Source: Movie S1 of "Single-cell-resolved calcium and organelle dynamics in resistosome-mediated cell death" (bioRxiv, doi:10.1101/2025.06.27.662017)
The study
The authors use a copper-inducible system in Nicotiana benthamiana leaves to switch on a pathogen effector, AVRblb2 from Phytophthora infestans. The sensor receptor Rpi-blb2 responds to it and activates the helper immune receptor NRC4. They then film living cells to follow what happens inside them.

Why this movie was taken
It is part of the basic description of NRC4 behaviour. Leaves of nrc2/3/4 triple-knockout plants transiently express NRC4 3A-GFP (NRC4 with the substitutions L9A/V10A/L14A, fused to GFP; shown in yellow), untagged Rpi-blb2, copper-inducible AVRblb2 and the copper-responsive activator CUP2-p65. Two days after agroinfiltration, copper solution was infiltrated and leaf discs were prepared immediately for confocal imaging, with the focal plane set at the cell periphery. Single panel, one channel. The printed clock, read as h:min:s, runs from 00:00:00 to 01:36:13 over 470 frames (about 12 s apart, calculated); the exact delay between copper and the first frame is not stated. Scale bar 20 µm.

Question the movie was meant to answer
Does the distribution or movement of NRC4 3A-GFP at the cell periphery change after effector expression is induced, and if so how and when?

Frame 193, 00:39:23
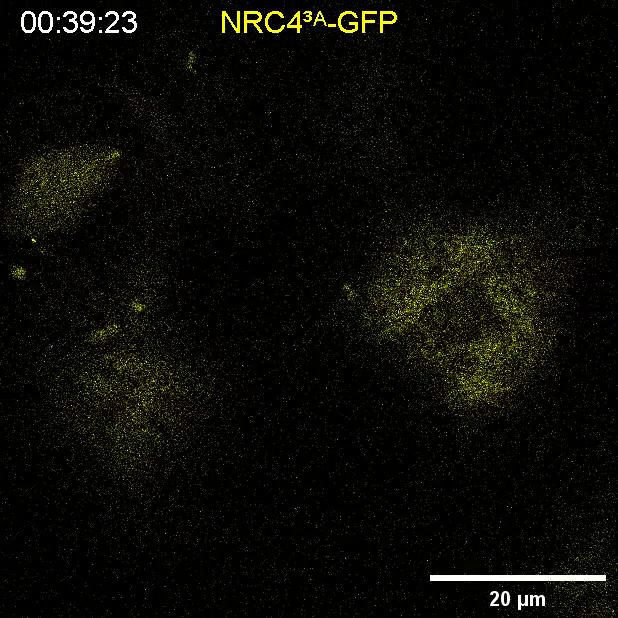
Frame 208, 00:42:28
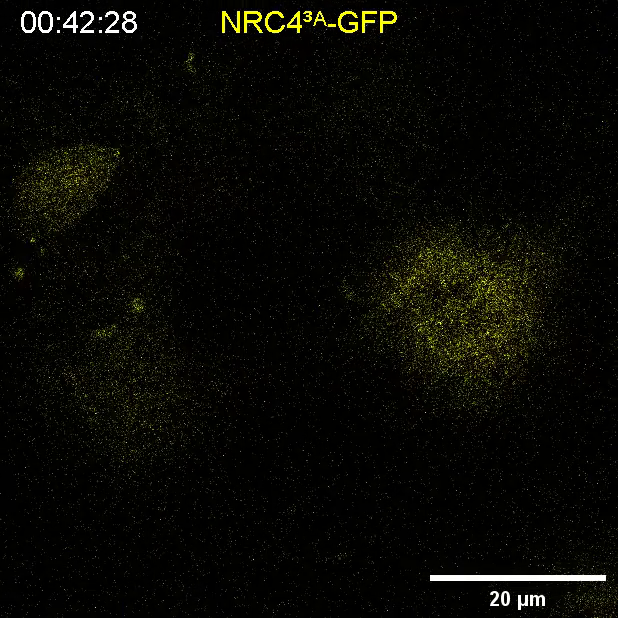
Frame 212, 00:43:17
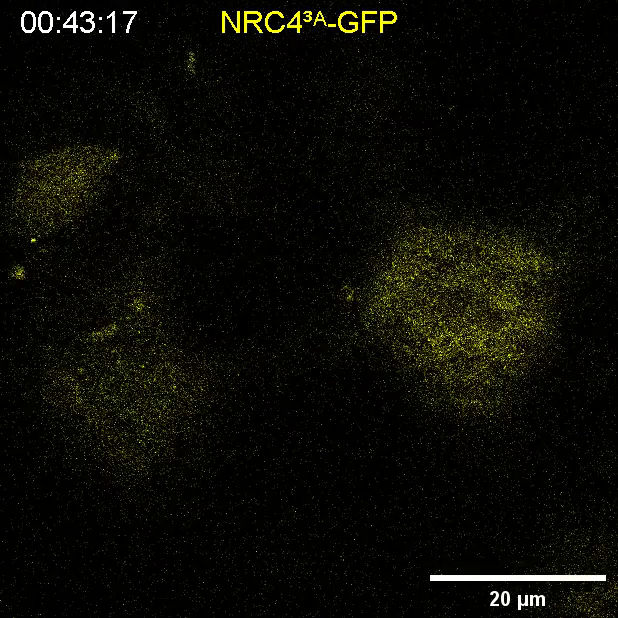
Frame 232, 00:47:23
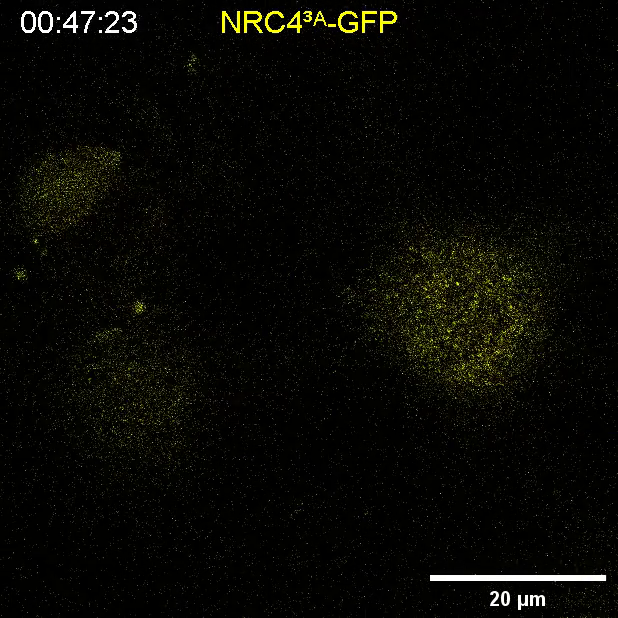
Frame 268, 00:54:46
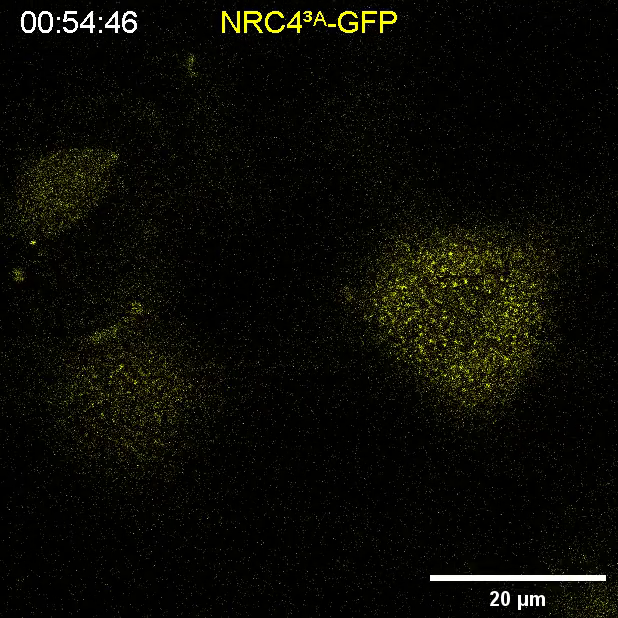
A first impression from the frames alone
NRC4 assembly sites appear to be fixed about 10-15 min before puncta are obvious, while soluble NRC4 still streams past. Seen in frames: strands and rings of NRC4 3A-GFP keep rearranging (frames 188-255), while a faint grain recurs at constant positions and later stands out as puncta. My notes put its first detection at about 35-40 min. Inference: activation is a gradual partition between a mobile pool and immobile sites, with early site choice followed by growth, rather than clusters that form in the cytoplasm and then dock. Whether the earliest grain marks the same sites as the mature puncta has not been tested directly; matching was only done over shorter steps. If the sites match, something at the cortex may mark them before much receptor arrives.

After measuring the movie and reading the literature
Immune receptor clusters grow at fixed spots early
In two patches of one film, faint stationary spots of the plant immune receptor NRC4 appear about 35-39 minutes in, some ten minutes before they are obvious by eye, and about two thirds (89 of 131) of the spots seen at 40-46 minutes still have a cluster at the same place 20 minutes later, while many more spots are added.

When NRC4 is switched on in a leaf cell, it leaves the flowing cytoplasm and gathers in bright dots at the cell edge. The first reader proposed that dot positions are settled 10-15 minutes before the dots are obvious. Two decisive controls cannot be run: no no-copper film is listed, and the 3A films carry no membrane marker. I corrected drift on a separate object and compared the mature dot map with earlier images at the matching place and at shifted places.

The observation holds in 2 of 2 patches of this movie, which may be one cell. In the main patch nothing matches the mature map for the first half hour. A match appears at about 35 minutes and climbs steadily, 0.08, 0.14, 0.23, 0.30, 0.39, against 0.00±0.025 at shifted places; the left patch follows about three minutes later. Dots found without the mature map agree. Of those seen at 40-46 minutes, 60 of 88 and 29 of 43 have a dot at the same place about twenty minutes later, against 20% by chance. Cytoplasm keeps streaming meanwhile.

The interpretation is only partly right. Early sites become the brightest. But about a third of early dots have no later partner, dot numbers rise until about 65-70 minutes, and the first pattern only partly resembles the later one even after noise correction. The rise has no plateau, so the apparent lead mainly reflects what averaging detects and the eye cannot. Averaging favours stationary objects, so mobile precursors are not excluded.

The other 3A movie shows a similar rise over about ten minutes. There, free mRFP also matches the dot map slightly at all times, and GFP exceeds it only from 31-34 minutes; earlier weak matches are therefore not receptor-specific. Wild-type NRC4, one cell, makes the change within a few minutes.

Whether something marks the sites beforehand is untested. Nothing is visible through NRC4. Wild-type filaments follow earlier microtubules in one cell, as the authors say, but 3A dots form no lines. The ER match is weak and confounded. Even spacing could come from optical blur.

The source paper already states that small immobile 3A puncta appear at 30-60 minutes and gradually brighten while cytosol stays dynamic; its kymograph and montage show this and its native gel detects complexes at half an hour. What is added is the trace-back, the persistence counts and the continuing addition of sites. Opened earlier papers describe NRC2 and NRG1 puncta, without site tracking in the passages read. I rate this as a sound refinement of a reported behaviour, limited to one movie in detail. A membrane or contact-site marker with 3A, faster frames and a no-copper film would decide whether a mark exists.

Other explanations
1. Clusters form in the cytoplasm and dock (about 15%): early dots are already stationary, but averaging selects stationary objects, so small mobile precursors are not excluded.
2. A cortical mark sets the sites beforehand (about 12%, compatible with the best reading): no 3A pattern before about 33 min. Spacing is more even than density-matched random points (0.70-0.77 against about 0.50 µm), but optical merging forbids close pairs. In wild type (1 cell) microtubule maps predict later NRC4 filaments (r 0.39 early, 0.50 just before), as the authors report; 3A shows no filaments and little directionality (0.04-0.09). ER in S14 matches weakly beforehand (about 0.08-0.14) and rises with NRC4; NRC4's own panel matches 0.15-0.22 that early, so static structures or bleed-through are likely.
3. Fixed-pattern noise, drift or compression (<3%): absent at shifted places and in early windows; pattern moves with tissue. The authors' methods state that time-lapses were drift-corrected; residual drift remains.
4. Focus change (<5%): intensity dips near frames 241 and 361, but relative contrast grows smoothly through the first.
5. Shared anatomy or crosstalk (accounts for a small part): in S2 mRFP also matches the later puncta map slightly throughout (0.03-0.11), and before 31 min GFP does no better (for example 0.107 and 0.104 at 15 min). Only the excess of GFP from 31-34 min is receptor-specific.

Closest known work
Nearest: the source preprint 10.1101/2025.06.27.662017 (opened): same movie, immobile puncta that gradually brighten, kymograph tracks. What is left as new is the trace-back to about 35 min, the persistence counts and the continuing addition of sites. PMC9975940 (opened, passages): activated NRC2-EEE moves from cytoplasm to uniformly distributed membrane puncta; single-plane images of inactive and activated states and an 'oligomerise then re-localise' model, no site tracking in the passages read. PMC10410763 (opened, passages): NRG1.1 forms membrane puncta and NRC4 puncta at the extrahaustorial and plasma membrane are summarised (Duggan et al. 2021, not opened). Abstracts only: PMC9975942 and PMC11524475 (NRC oligomerisation), PMC7831003 (ORAI1 clusters at rest precede puncta; animal analogy). Six searches of the open subset only.

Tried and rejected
Drift from the small top spot: too noisy. First drift script failed on a library argument. Broken-line onset as a start date: depends on fit range. Grain present from frame 1: rejected, null before about 33 min in both patches. One early-window exception, left patch frames 1-30, Spearman 0.31 p=0.001, was not reproduced in the next three windows (-0.15, -0.09, 0.05). Against site choice by brightness in the left patch: Spearman 0.04 at 166-195, 0.24 at 196-225. Fate of early dots by 'above threshold within 2 px' (0.97): uninformative, shifted places give 0.75. Frozen mature pattern: rejected, noise-corrected r 0.79 between 301-340 and 386-415. S3 with bright-field drift correction: 0.27 at 40.4 min, 0.57 at 42.1; 0.115 at 36.9 (far maximum 0.09) left undecided. S2 free search before about 31 min lost registration; fixed-place test run instead. S6 is edge-on and was only viewed.

